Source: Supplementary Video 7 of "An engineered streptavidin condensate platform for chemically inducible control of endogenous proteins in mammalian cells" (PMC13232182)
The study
The authors build a chemically controlled tool for acting on proteins in living mammalian cells. It uses streptavidin and cargo proteins carrying a short streptavidin-binding peptide (SBP).

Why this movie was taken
It tests a two-drug version of the tool on a model cargo. Human U2OS cells were transfected with PB1-FKBP (not fluorescent; PB1 is a self-associating domain), streptavidin-mCerulean3-FRB and SBP-YFP. Rapamycin makes FKBP and FRB bind each other; biotin competes with SBP for streptavidin. Left panel: SBP-YFP, the cargo (green). Middle: streptavidin-mCerulean3-FRB (cyan). Right: merge, with SBP-YFP green and streptavidin-mCerulean3-FRB magenta. Live wide-field fluorescence, 60x objective, 37 °C, one image every 20 s, printed clock from -3 to 60 min. Rapamycin (100 nM) is added at 0 min and biotin (200 µM) at 45 min, with rapamycin still labelled; additions are printed on the frames. Scale bar 10 µm.

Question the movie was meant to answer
Does the distribution of each of the two fluorescent proteins in the cell change after each addition, and if so how, where and how soon?

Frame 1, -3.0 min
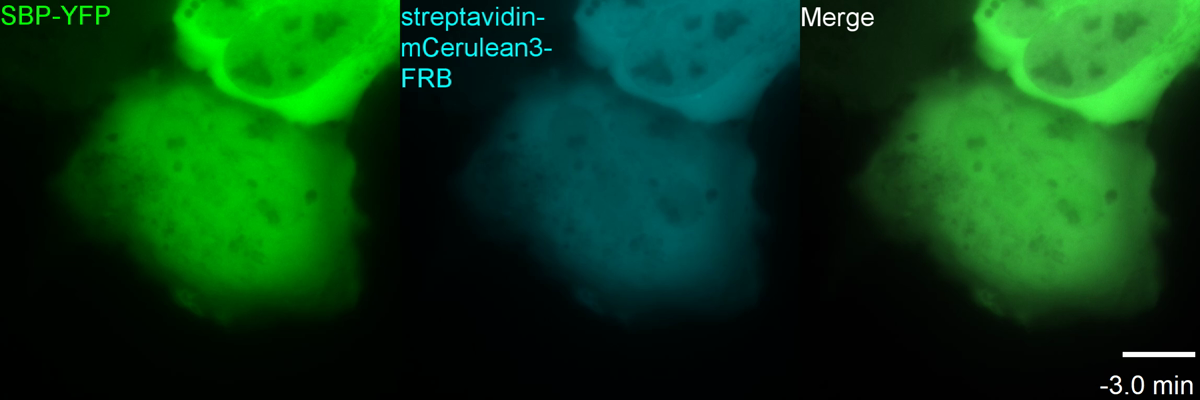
These U2OS cells carry a three-part, drug-controlled system, and before any drug both visible proteins are dispersed. Streptavidin normally assembles into a tetramer, so streptavidin-mCerulean3-FRB should present several FRB domains and several pockets for the SBP tag on SBP-YFP. The unlabelled PB1-FKBP probably forms oligomers displaying many FKBPs, as some PB1 domains polymerise by themselves [PMC6978347]. Rapamycin should bridge FKBP to FRB, and joining two multivalent partners could crosslink them into clusters that carry the cargo along. Biotin should then compete SBP-YFP off streptavidin without breaking the rapamycin bridge, testing whether cargo can be freed while the scaffold stays assembled.

At -3 min, SBP-YFP and streptavidin-mCerulean3-FRB spread smoothly through both cells, with no bright puncta, so any PB1-FKBP assemblies are not visibly concentrating either protein. The upper cell expresses more of both; its cytoplasm outshines its nucleus, where nucleoli exclude the proteins. The weaker nuclear signal fits cargo partly held in large streptavidin complexes that enter nuclei poorly, though thicker cytoplasm in wide-field could contribute. In the lower cell, the larger dark patches sit inside faint rounded outlines and are probably nucleoli; the smaller gaps are probably vesicles or other organelles that exclude soluble protein. The matching diffuse patterns are compatible with SBP–streptavidin binding but cannot prove it, since unbound proteins would look similar.

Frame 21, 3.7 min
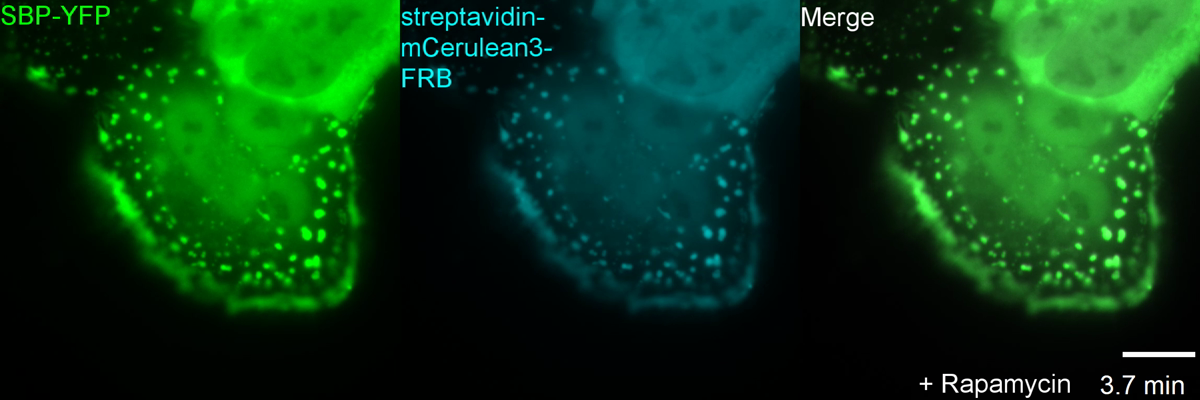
Rapamycin condenses the scaffold within minutes, and the cargo goes with it. The first sign is at the lower cell's margin, where evenly spaced beads appear by 0.3–0.7 min and join into a rim; faint, shifting bright spots there before the drug were probably ruffles. The dim neighbour forms puncta from 0.7 min. Fine puncta appear in the lower cell's cytoplasm at about 1.7–2 min, first near the periphery and then toward the nuclei. By 3.7 min they are larger, and the peripheral cytoplasm has darkened, so dispersed protein is being drawn into clusters that probably grow by both recruitment and coalescence. SBP-YFP has no FRB, so its recruitment is best explained by binding to streptavidin, which the diffuse pattern could not show.

The brighter upper cell still looks almost diffuse. The order from dim to bright, and from periphery inward, fits incoming rapamycin being used up as it fills its binding sites, although different amounts of unseen PB1-FKBP could also set the delay.

The nuclei stay diffuse, probably because PB1-FKBP assemblies are mainly cytoplasmic. Several rounded nuclear outlines now show, so the lower cell may be multinucleate.

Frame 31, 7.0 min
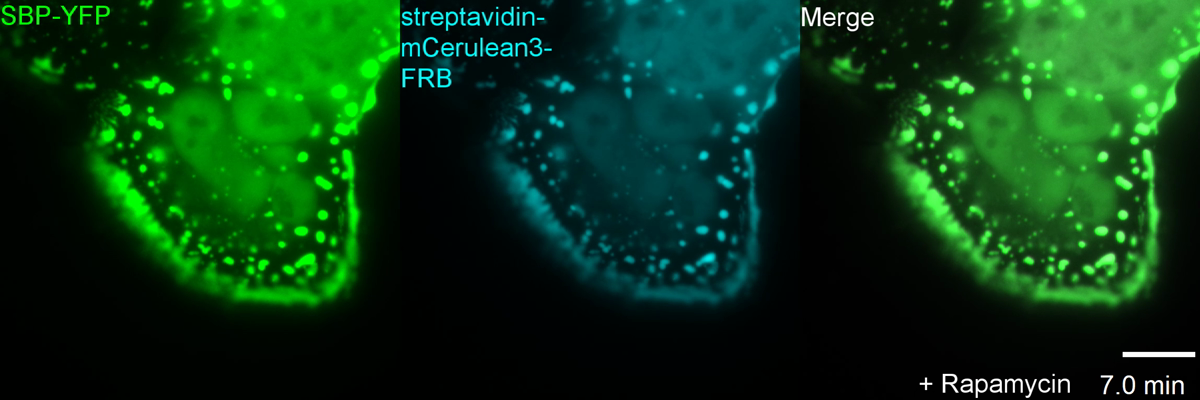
The clusters now grow by two routes at once, taking up more dispersed protein and merging with neighbours. In the lower cell their number hardly changes between 3.7 and 7.0 min, but their typical area rises by about a third and the streptavidin signal over the nuclear region falls by about a quarter. Neighbours near its lower edge join into one large body by about 4.7 min, which is still irregular at 7.0 min, and several others stay elongated. Coalescence followed by slow rounding suggests a viscous or partly gelled crosslinked network, although crowding or attachment to cell structures could also hold these shapes. SBP-YFP stays with streptavidin-mCerulean3-FRB throughout.

The upper cell now condenses too: fine grains appear along its free border from about 4.0 min, then large bodies form while its cytoplasm dims to near the nuclear level. Its larger protein pool may simply take longer to bridge, so PB1-FKBP need not be too scarce.

The lower cell's nuclei stand out against depleted cytoplasm. Some of the loss over them is probably overlying cytoplasm draining, and the diffuse pool that remains suggests slow exchange. The rim holds both proteins and has become a nearly continuous band.

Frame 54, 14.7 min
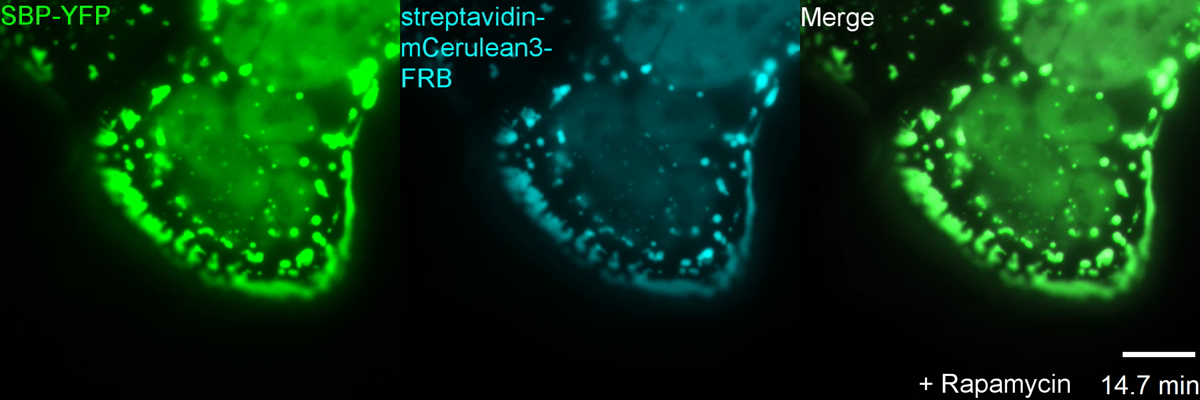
The system has moved from fast recruitment to slow remodelling of the condensed scaffold. The lower cell's rim, a nearly continuous band at 7.0 min, splits progressively from about 8 min, and by 14.7 min much of it is separate blobs and short strands with dark gaps between them. This fits condensed material rather than ruffling as the main source of the rim, although the membrane may help shape it and part of the edge remains continuous.

Fusion continues without much relaxation. Near the border with the upper cell, neighbouring bodies join by about 11 min into a lobed mass that is still lobed at 14.7 min, and the large lower body stays irregular. That strengthens the case for a viscous or gel-like network, possibly tethered.

Small puncta over the nuclei, faintly present since about 4 min, become gradually clearer and then sharpen at about 13.7 min, when a focus change probably contributes; wide-field cannot say whether they lie inside or in overlying cytoplasm. Both cells' nuclei keep a diffuse pool, steady since 7 min in the lower cell, while SBP-YFP still matches streptavidin-mCerulean3-FRB in the clusters, so cargo remains held.

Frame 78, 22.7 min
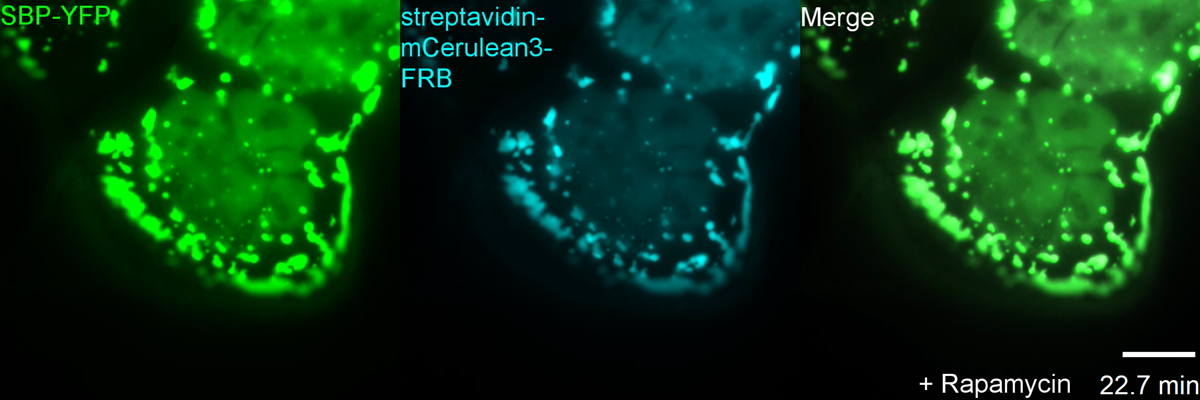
The lower cell now spreads a thin sheet of cytoplasm past its rim of condensates, and the condensates stay behind. Its faint left margin moves out by about 2.5 µm between 14.7 and 22.7 min. Most of both proteins is condensed, so the sheet is nearly dark and easy to miss.

The scaffold itself keeps remodelling slowly. Bodies drift into contact and stick, but barely round up. In the lower cell, irregular bodies near its left tip move about 3 µm over these 8 min. One gathers nearby puncta into a rosette with distinct lobes, while another closes on the chain beside the nucleus. On the opposite side of the nuclei, a round punctum and an elongated body meet by about 21 min and keep their shapes. Persisting lobes after contact suggest crosslinks that rearrange slowly, so adhesion outpaces relaxation. Cytoskeletal transport or cytoplasmic flow probably brings the bodies together.

The smallest puncta over the nuclei look round, as expected if small viscous droplets relax faster, though optical blur would also round them. They change little, and the nuclei still hold a steady diffuse pool of both proteins, supporting slow exchange with the cytoplasm.

SBP-YFP still follows streptavidin-mCerulean3-FRB in the large bodies, so rapamycin alone shows no sign of releasing cargo.

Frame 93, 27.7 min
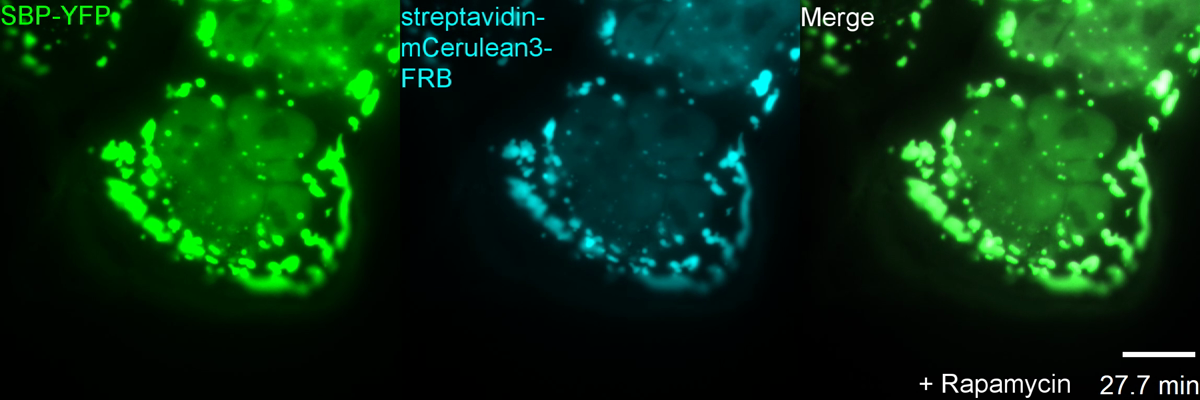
The condensed scaffold continues its slow remodelling, and material that has joined still does not relax into spheres. At the right of the lower cell, a thin beaded strand links a lobed mass toward the bodies at the upper cell's border. The strand thins and parts by about 25 min, leaving the mass with a pointed tip as it closes on the top of the rim band. By 27.7 min the two look continuous. A drawn-out strand and lasting point suggest material under tension, probably from cell-edge retraction or cytoskeletal pulling, and fit a cohesive, slowly rearranging network.

Near the upper border, a round punctum travels about 3 µm to the edge of an irregular body, while the punctum and elongated body that met by 21 min remain a dumbbell. Paired small puncta over the nuclei barely move or merge, so they are probably confined.

SBP-YFP still matches streptavidin-mCerulean3-FRB, and the nuclei keep their diffuse pool, so cargo remains held.

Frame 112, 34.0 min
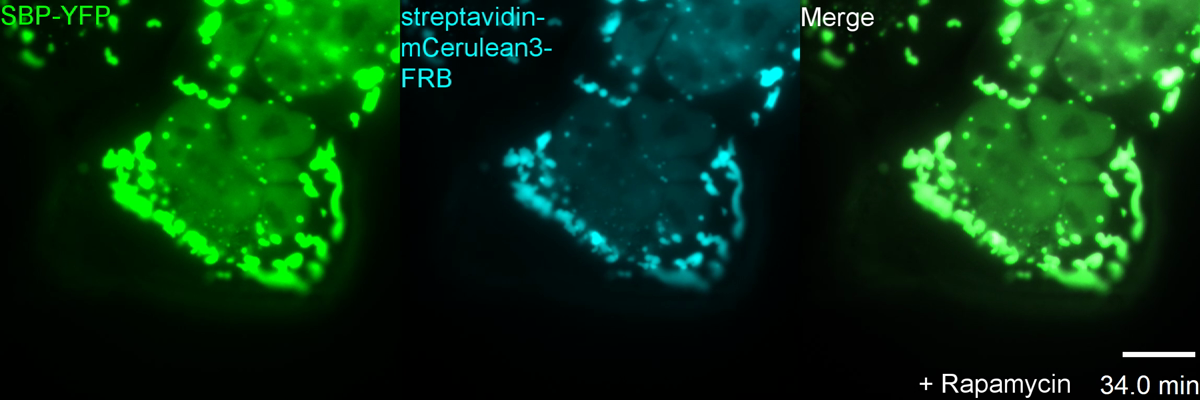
The scaffold stays in its slow remodelling phase, with bodies being gathered together faster than they fuse. Along the lower cell's upper border, the irregular body with its round punctum and a separate elongated body close the gap by about 33 min, forming a chain whose members remain distinct. Near the left tip, lobed bodies pack against the chain beside the nucleus, and the lower-left rim draws into a straighter, denser row.

The cell is not simply shrinking: faint cytoplasm beyond the lower-left rim keeps brightening and reaches several micrometres past it, so the cell stays spread while its condensates move inward. Actomyosin flow or motor-driven transport explains this better than retraction of that edge, although no cytoskeletal marker is present to tell them apart.

On the right, the mass that met the rim band remains attached, and its tip stays pointed over six minutes, so shape relaxation is still very slow.

The puncta over the nuclei keep nearly the same arrangement within each nuclear outline, which favours their being inside the nuclei or attached to them over drifting freely in overlying cytoplasm. SBP-YFP still matches streptavidin-mCerulean3-FRB, and the diffuse nuclear pool persists, so there is no sign of cargo release before biotin.

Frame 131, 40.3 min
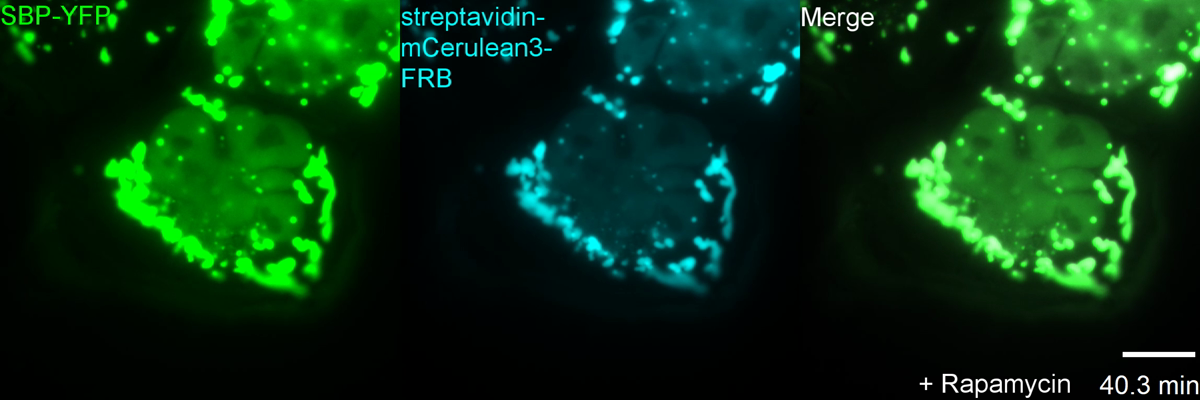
The scaffold is still compacting slowly under rapamycin, and bodies stick quickly but relax slowly. In the chain along the lower cell's upper border, the hooked body shortens and straightens within about 3 min, and its joint with the round punctum becomes harder to see, so some crosslinks do rearrange. A second round punctum, which had lain near the border with the upper cell, attaches by about 38 min, yet still stands out as a lobe. On the right, a small punctum meets the rim band by about 37.7 min and remains as a spur, while the mass above keeps its pointed tip.

Bodies at the left tip pack closer, and the right-hand band shifts about 1 µm inward. The faint outer margin of the cell stays where it was, so inward flow or transport fits better than edge retraction. A cleft between nuclear lobes darkens and shows tiny puncta, probably cytoplasmic, whereas most puncta within the nuclear outlines keep their arrangement.

SBP-YFP still matches streptavidin-mCerulean3-FRB in the condensates, and both keep a diffuse nuclear pool, giving a stable cargo-bound baseline before biotin.

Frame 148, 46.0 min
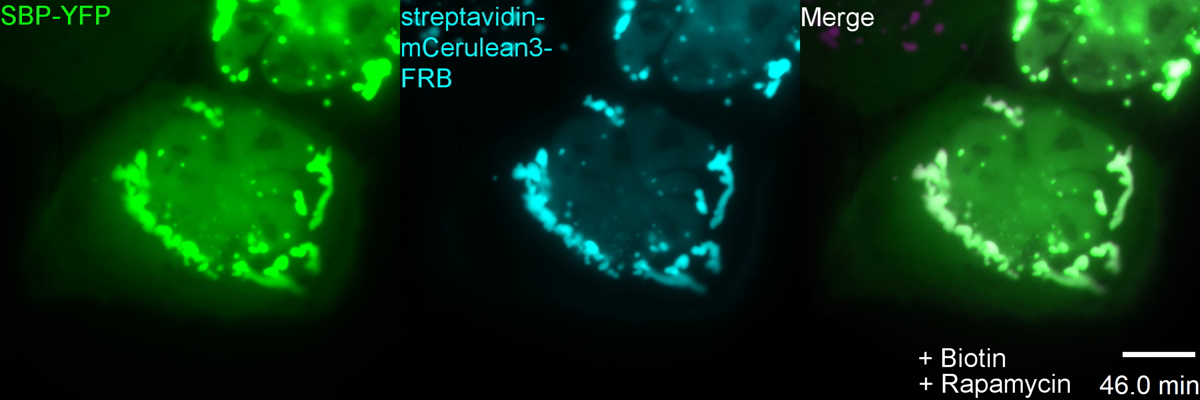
Biotin is now freeing the cargo while the rapamycin-built scaffold stays condensed. SBP-YFP matches streptavidin-mCerulean3-FRB through 45.0 min. In the dim neighbour it has dropped by about half by 45.3 min and is gone from the puncta by 45.7 min, although they keep streptavidin. In the lower cell, diffuse SBP-YFP also rises from 45.3 min, and by 46.0 min its bodies visibly dim, most clearly along the upper chain and on the left. In vitro, SBP leaves streptavidin by itself with a half-time of roughly 14–23 min [PMC3712923], so such fast loss suggests that biotin actively displaces the tag as well as blocking rebinding. It also implies that the slowly relaxing network is permeable to small proteins.

Release is incomplete: the lower cell's inner and right-hand bodies and the upper cell's condensates retain much cargo, perhaps because more streptavidin sites must fill. Streptavidin becomes a few percent brighter in step with cargo loss, also in the dim neighbour, possibly because mCerulean3 loses energy transfer to YFP, though focus could contribute.

Freed cargo lights up the thin cytoplasm that the lower cell had already spread past its rim of condensates.

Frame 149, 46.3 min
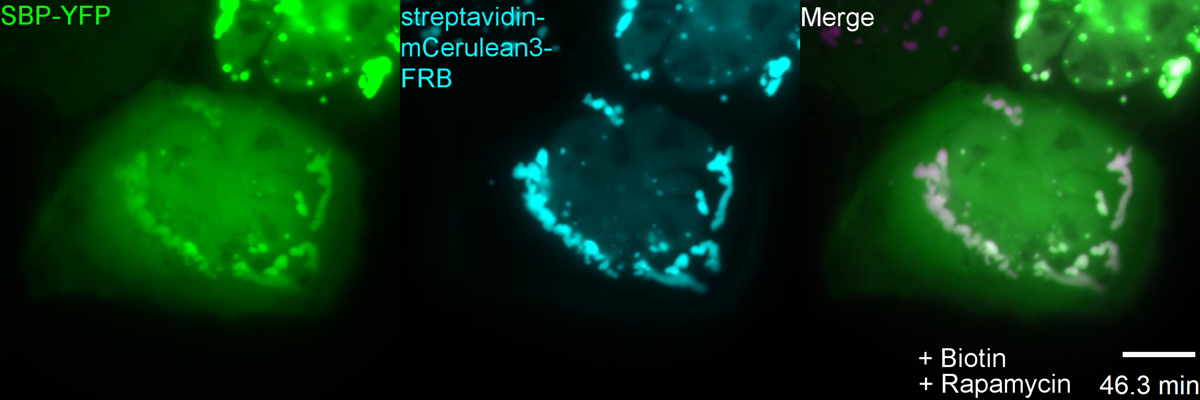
Cargo release is now obvious across the lower cell: within 20 s, SBP-YFP drains visibly from most of its condensates and reaches the cytoplasm out to the periphery, while streptavidin-mCerulean3-FRB keeps the bodies' shapes and brightness. The step looks more abrupt than it is. Diffuse SBP-YFP has climbed steadily since 45.3 min, and the brightest bodies were saturated on the display, hiding their first losses. Biotin is therefore clearing the client without dismantling the rapamycin-bridged scaffold. Even thick bodies empty within about a minute, so the network that hardly rounds over many minutes still lets small proteins through.

The left-hand bodies and the chain along the upper border lose most, while inner and lower-right bodies keep more cargo, as does much of the row between them. Biotin alone should diffuse across a cell in seconds, so this gradient probably reflects streptavidin capturing it on the way in. Several puncta over the nuclei also fade, and the cytoplasm now nearly matches the nuclei, hiding much of their outline.

The upper cell's condensates remain cargo-rich, consistent with its larger streptavidin pool taking longer to fill, though saturated display could hide early loss.

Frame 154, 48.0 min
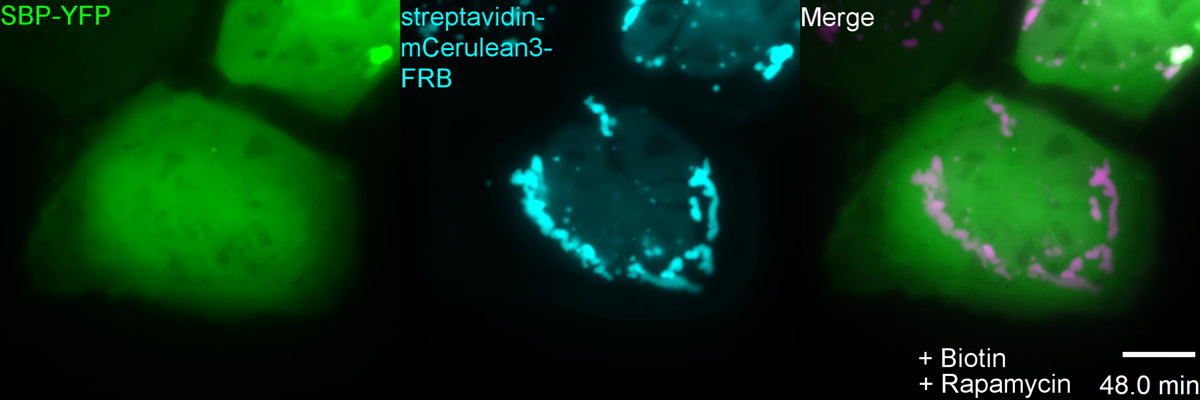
Biotin has now freed nearly all the visible cargo in both large cells, while the rapamycin-built scaffold persists. In the lower cell, SBP-YFP leaves the remaining condensates within another 20 s. By 46.7 min it is spread through cytoplasm and nuclei, excluded mainly from nucleoli and other dark compartments, yet streptavidin-mCerulean3-FRB still marks the same bodies.

The upper cell follows later: its small peripheral puncta fade from about 46.7 min and the perinuclear ones lose cargo by 48.0 min, as SBP-YFP fills the cytoplasm to the cell edge. The largest body still holds cargo, its bright part shrinking from the lower end. Release ordered by expression level and then by body size supports biotin being consumed as it fills streptavidin sites, though display saturation may hide earlier loss in the largest body.

The lower cell's right-hand bodies move slightly inward without dispersing, so cargo is not needed to hold the scaffold together.

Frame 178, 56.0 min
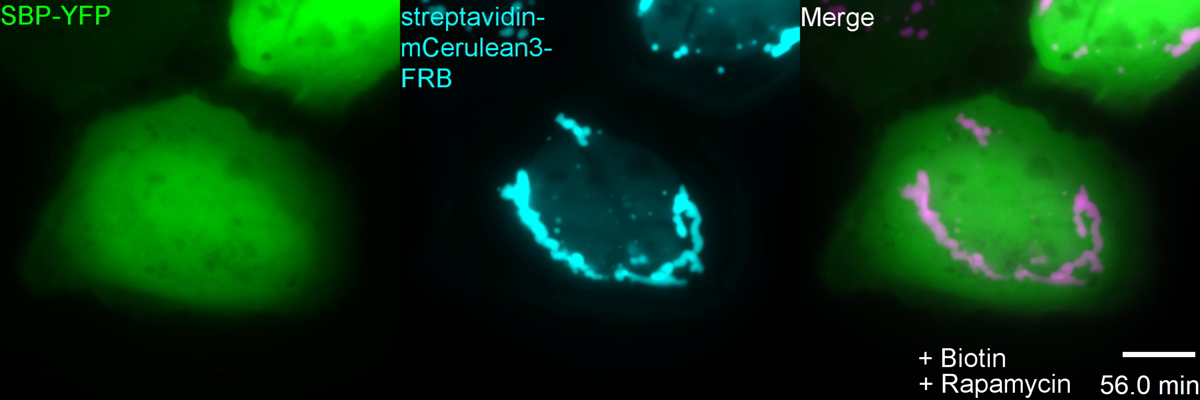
Biotin has finished releasing visible cargo, and the scaffold carries on without it. The upper cell's largest body, the last to hold SBP-YFP, matches its surroundings by 48.3 min and from 48.7 min is slightly darker than the diffuse cargo brightening around it. No cargo clusters return through 56.0 min, so biotin is probably keeping the streptavidin pockets occupied. A small bound remnant could still be hidden under the bright cytoplasm.

Streptavidin-mCerulean3-FRB bodies keep joining. In the lower cell, clefts within the left-hand mass close by about 52 min, its row becomes more continuous, and on the right an elongated body meets the mass above it. Their lobed outlines persist, so slow relaxation probably comes from the rapamycin-bridged PB1 network rather than from cargo.

Diffuse streptavidin still outlines the lower cell's nuclei against depleted cytoplasm, whereas freed SBP-YFP fills both compartments. This contrast fits small cargo crossing nuclear pores easily while large streptavidin complexes exchange slowly.

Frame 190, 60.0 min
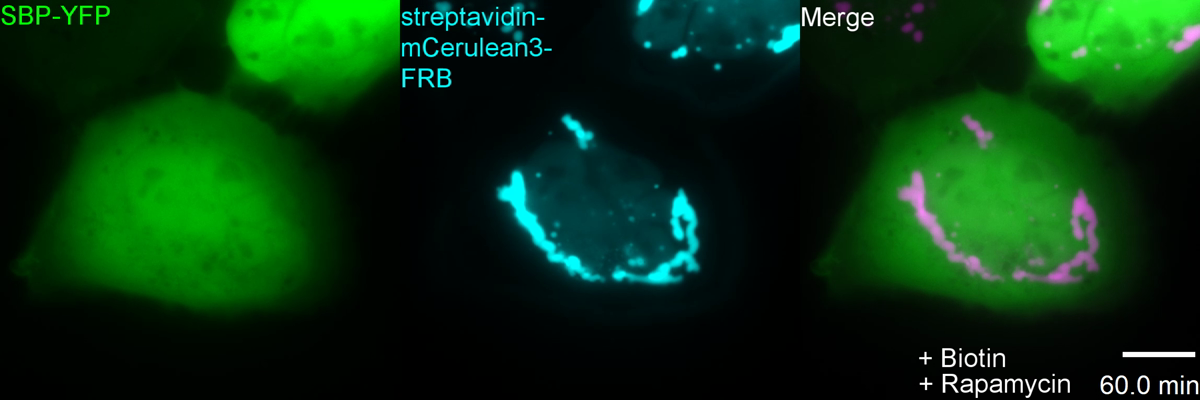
The system has settled into its two-drug end state: the scaffold stays condensed while the cargo stays free. Fifteen minutes after biotin, SBP-YFP fills cytoplasm and nuclei with no clusters returning, so streptavidin's pockets probably remain occupied by biotin. The upper cell's bodies look pale in the merge because streptavidin overlies bright diffuse cargo, which need not mean retained SBP-YFP.

Streptavidin-mCerulean3-FRB bodies barely change shape. A small punctum reaches the lower cell's upper chain by about 57.3 min and then stays beside or attached to it, but the hook on the right and the lobed left-hand mass persist, and a gap still separates the left row from the lower-right one. Rapamycin crosslinks therefore hold a slowly relaxing network without bound cargo.

Most puncta over the nuclei keep their arrangement, and the diffuse nuclear streptavidin remains, consistent with confinement and slow exchange. The lower cell's left margin becomes more pointed, probably from ordinary edge movement.

